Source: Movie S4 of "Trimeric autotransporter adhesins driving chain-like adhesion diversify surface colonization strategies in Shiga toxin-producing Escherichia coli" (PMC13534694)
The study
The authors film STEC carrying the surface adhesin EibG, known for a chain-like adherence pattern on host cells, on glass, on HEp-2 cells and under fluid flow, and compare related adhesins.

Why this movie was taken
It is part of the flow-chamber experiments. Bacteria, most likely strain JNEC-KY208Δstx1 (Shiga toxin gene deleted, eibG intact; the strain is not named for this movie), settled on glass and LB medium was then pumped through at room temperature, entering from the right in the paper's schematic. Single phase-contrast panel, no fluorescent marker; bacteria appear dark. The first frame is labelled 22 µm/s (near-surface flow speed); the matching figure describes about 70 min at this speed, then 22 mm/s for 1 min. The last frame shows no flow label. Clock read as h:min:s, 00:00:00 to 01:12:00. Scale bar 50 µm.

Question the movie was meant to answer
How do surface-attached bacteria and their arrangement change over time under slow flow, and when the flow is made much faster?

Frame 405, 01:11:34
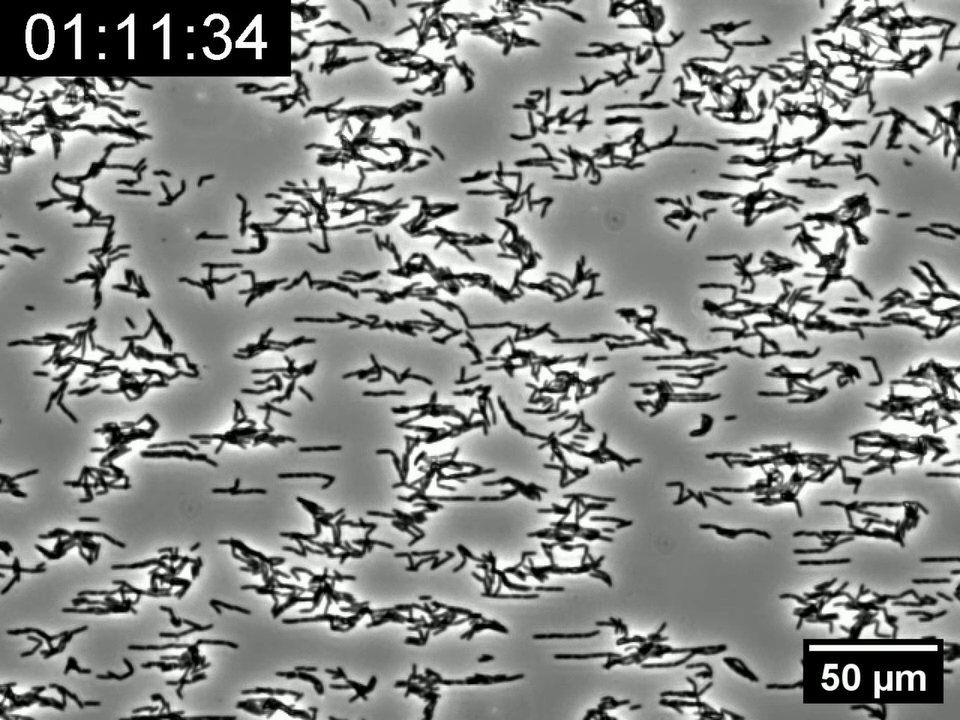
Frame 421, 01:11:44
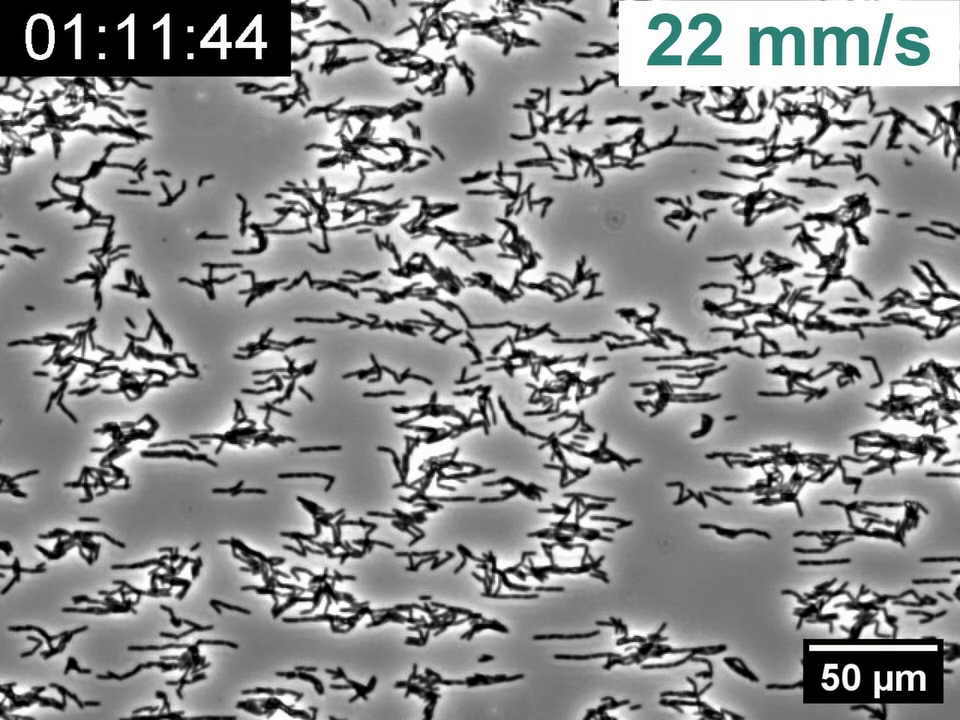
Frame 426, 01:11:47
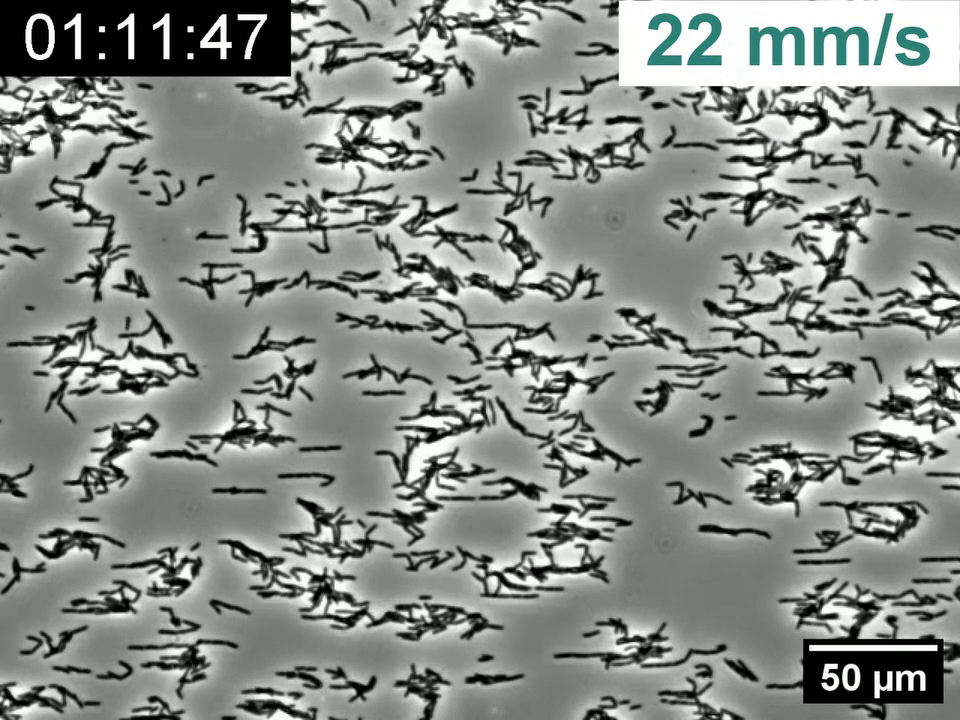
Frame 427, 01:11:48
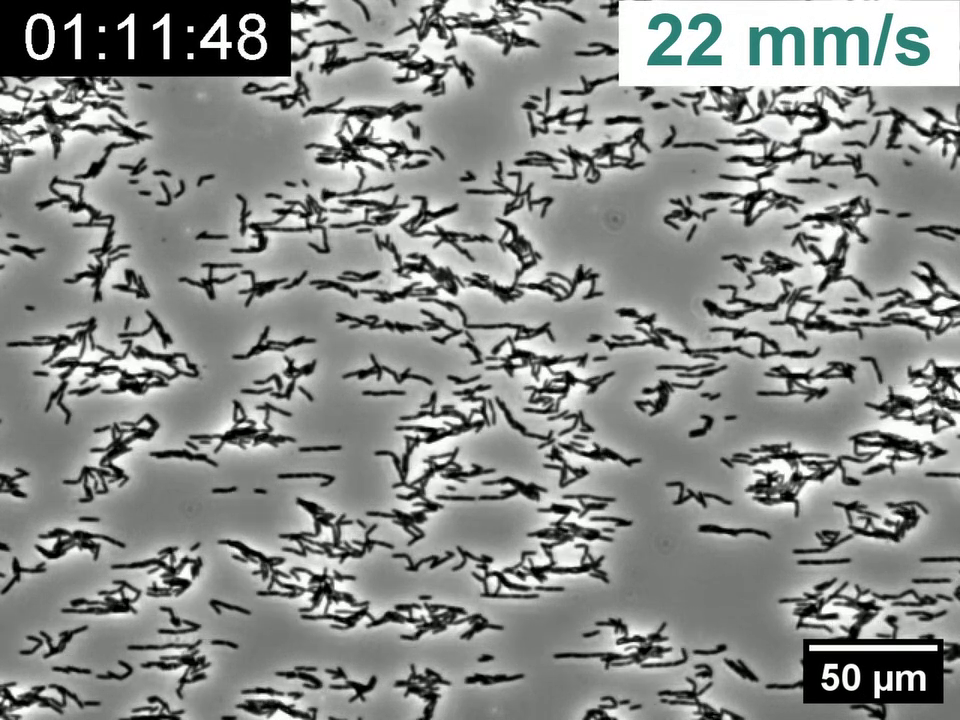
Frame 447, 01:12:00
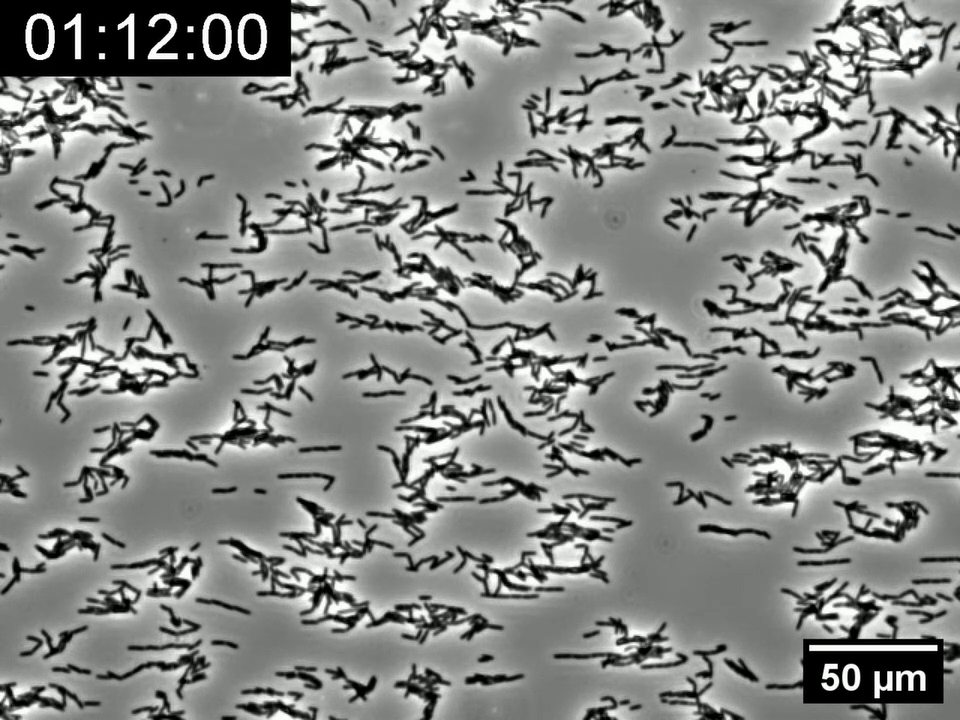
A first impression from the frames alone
Folded chains spring back upstream over seconds, reclose and reopen. Seen: arms swing upstream from about 01:11:38 over six or seven seconds, are thrown downstream by 01:11:45, and move back again from about 01:11:51. Established: a micrometre-scale elastic rod freed in water should relax far faster than seconds. Inference: either drag fell gradually because of compliance in the pump and tubing, or adhesive joints creep with internal friction after unloading. The second would be a viscoelastic property of adhesin-linked chains. Weak backflow is a third possibility.

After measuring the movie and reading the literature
Folded bacterial chains reopen after fast flow
After each of two fast-flow episodes in one movie, some bacterial chains folded by the flow swung back open over several seconds; whether the slowness comes from the chains or from liquid that was still moving was not settled, though the second is more likely.

What could not be tested comes first: near-surface flow speed during the recoil was not measured, its direction gave conflicting answers, and no movie contains a valve-controlled stop. The cause is therefore open.

The recoil itself is real, in 2 of 2 fast-flow episodes of one movie. A U-shaped chain at lower left is folded downstream, opens over frames 411-421 (bearing 58 to 26 deg), is folded again at 423, and reopens over 434-447 (48 to 24 deg) (images). The folded state is read from images, because the angle scan then picks up the base chain. In the first recovery 27 of 28 moving regions went upstream; four lie in the scale-bar box, and without them it is 24 of 24, three by a single jump. In the second it is 55 of 65, uncorrected. Only 2-7% of dark pixels moved over 2 px, so this concerns free arms, not the mat. Drift was at most 0.3 px. Half of the displacement took 2.8 and 1.8 s from window start, 90% 5.4 and 6.4 s.

The one chain measured ends at nearly the same bearing twice, which hints at a rest shape.

Why so slow? Labels do not help: arms stay folded about 8 s after the 6.5 mm/s label disappears and are reopening under the 22 mm/s label. Unattached cells are better witnesses. In the second recovery their widest streaks fall from 134 px at frame 437 to 72 at 439 and 47 at 443 (images), so liquid was still moving and apparently slowing. That evidence is thin: 2 of 19 objects at 437 exceeded 90 px, the median arm had already recovered 79% by then, and widths do not fall steadily afterwards. In the first recovery streaks appear in one frame, 418, with the chain nearly open.

Flow dying down in a positive-pressure line fits best, at about 55%. Slow stops from air in a syringe line are documented, though no air is reported here. Quick folding with slow opening fits, as does a rough drag argument that so weak a spring should have been folded already at 22 um/s. Backflow is about 25%: one blob match favours upstream, three downstream, some no better than chance. Joint creep is about 15%, not excluded because early flow was unmeasured.

The paper's matched text, Fig. S1 legend and review passages do not mention recoil. Figure images were unavailable and MOESM12 was not opened. Five other movies offered no usable flow stop. Beads near the glass through a valve-controlled stop would decide it.

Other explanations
1. Backflow pushing arms upstream (about 25%). For: upstream motion in 24 of 24 regions (A, scale bar removed) and 55 of 65 (B); the 440-442 blob match is +235 px upstream, score 0.47, above null maximum 0.34. Against: 439-440 matches -392 px downstream (0.39, equal to null maximum); 442-443 (0.26, equal to null maximum) and 445-447 (0.26, above null maximum 0.22) also favour downstream; U chain ends at similar bearings (26, 24 deg), short of fully upstream. Net upstream motion is also what elastic recoil predicts. Not excluded.
2. Viscoelastic creep or internal friction in joints (about 15%). For: fast step then slow tail in B; regions recover at different rates; most of B's recovery precedes any measured streak. Against: liquid was still moving during the tail to at least 440; no measurable slow creep just before recovery A. Creep after the first loading was not quantified.
3. Drift, focus or frame artefact (about 4%). Against: drift at most 0.3 px and large local shape changes beside fixed neighbours. Duplicates, loose labels and the four scale-bar regions do limit the numbers.
4. Brownian swinging (under 1%): motion is directed and synchronous.

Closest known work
Nearest opened: PMC7281095: after a syringe pump is turned off, air compliance prolongs the time to stop flow in a microchannel; a pinch valve stops it at once. Same: syringe-driven channel and slow stop. Differs: blood; no air cavity is reported for this rig. What is left as new is only the repeated folding and reopening of EibG-type chains, in one movie; its cause is untested.
Not opened beyond the abstract opening: PMC12802323 (flow bends P. aeruginosa flagella; differs: flagella, not chains), PMC3683016 (type I pili extend and contract under shear; differs: tether length), both; PMC10313507 (P. aeruginosa biofilm creep; differs: bulk biofilm), a check. No paper on recoil of adhesin-linked chains appeared in three searches.

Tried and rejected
TV-L1 flow returned no output. Dark-blob detection was swamped by moved chains. First U-chain angle used a wrong elbow and was flat. Second measure is valid only when the arm crosses the ring; its 180 deg readings are the base chain and are withdrawn as arm angles. Bright-blob lengths in a check were contaminated by moving arms, and those in a check may still include some. Free-cell direction by cross-correlation gave conflicting signs. Comparing A and B curves could not separate flow decay from creep. My first version overstated how much of the recovery the streaks cover and counted scale-bar regions as arms; both are corrected.

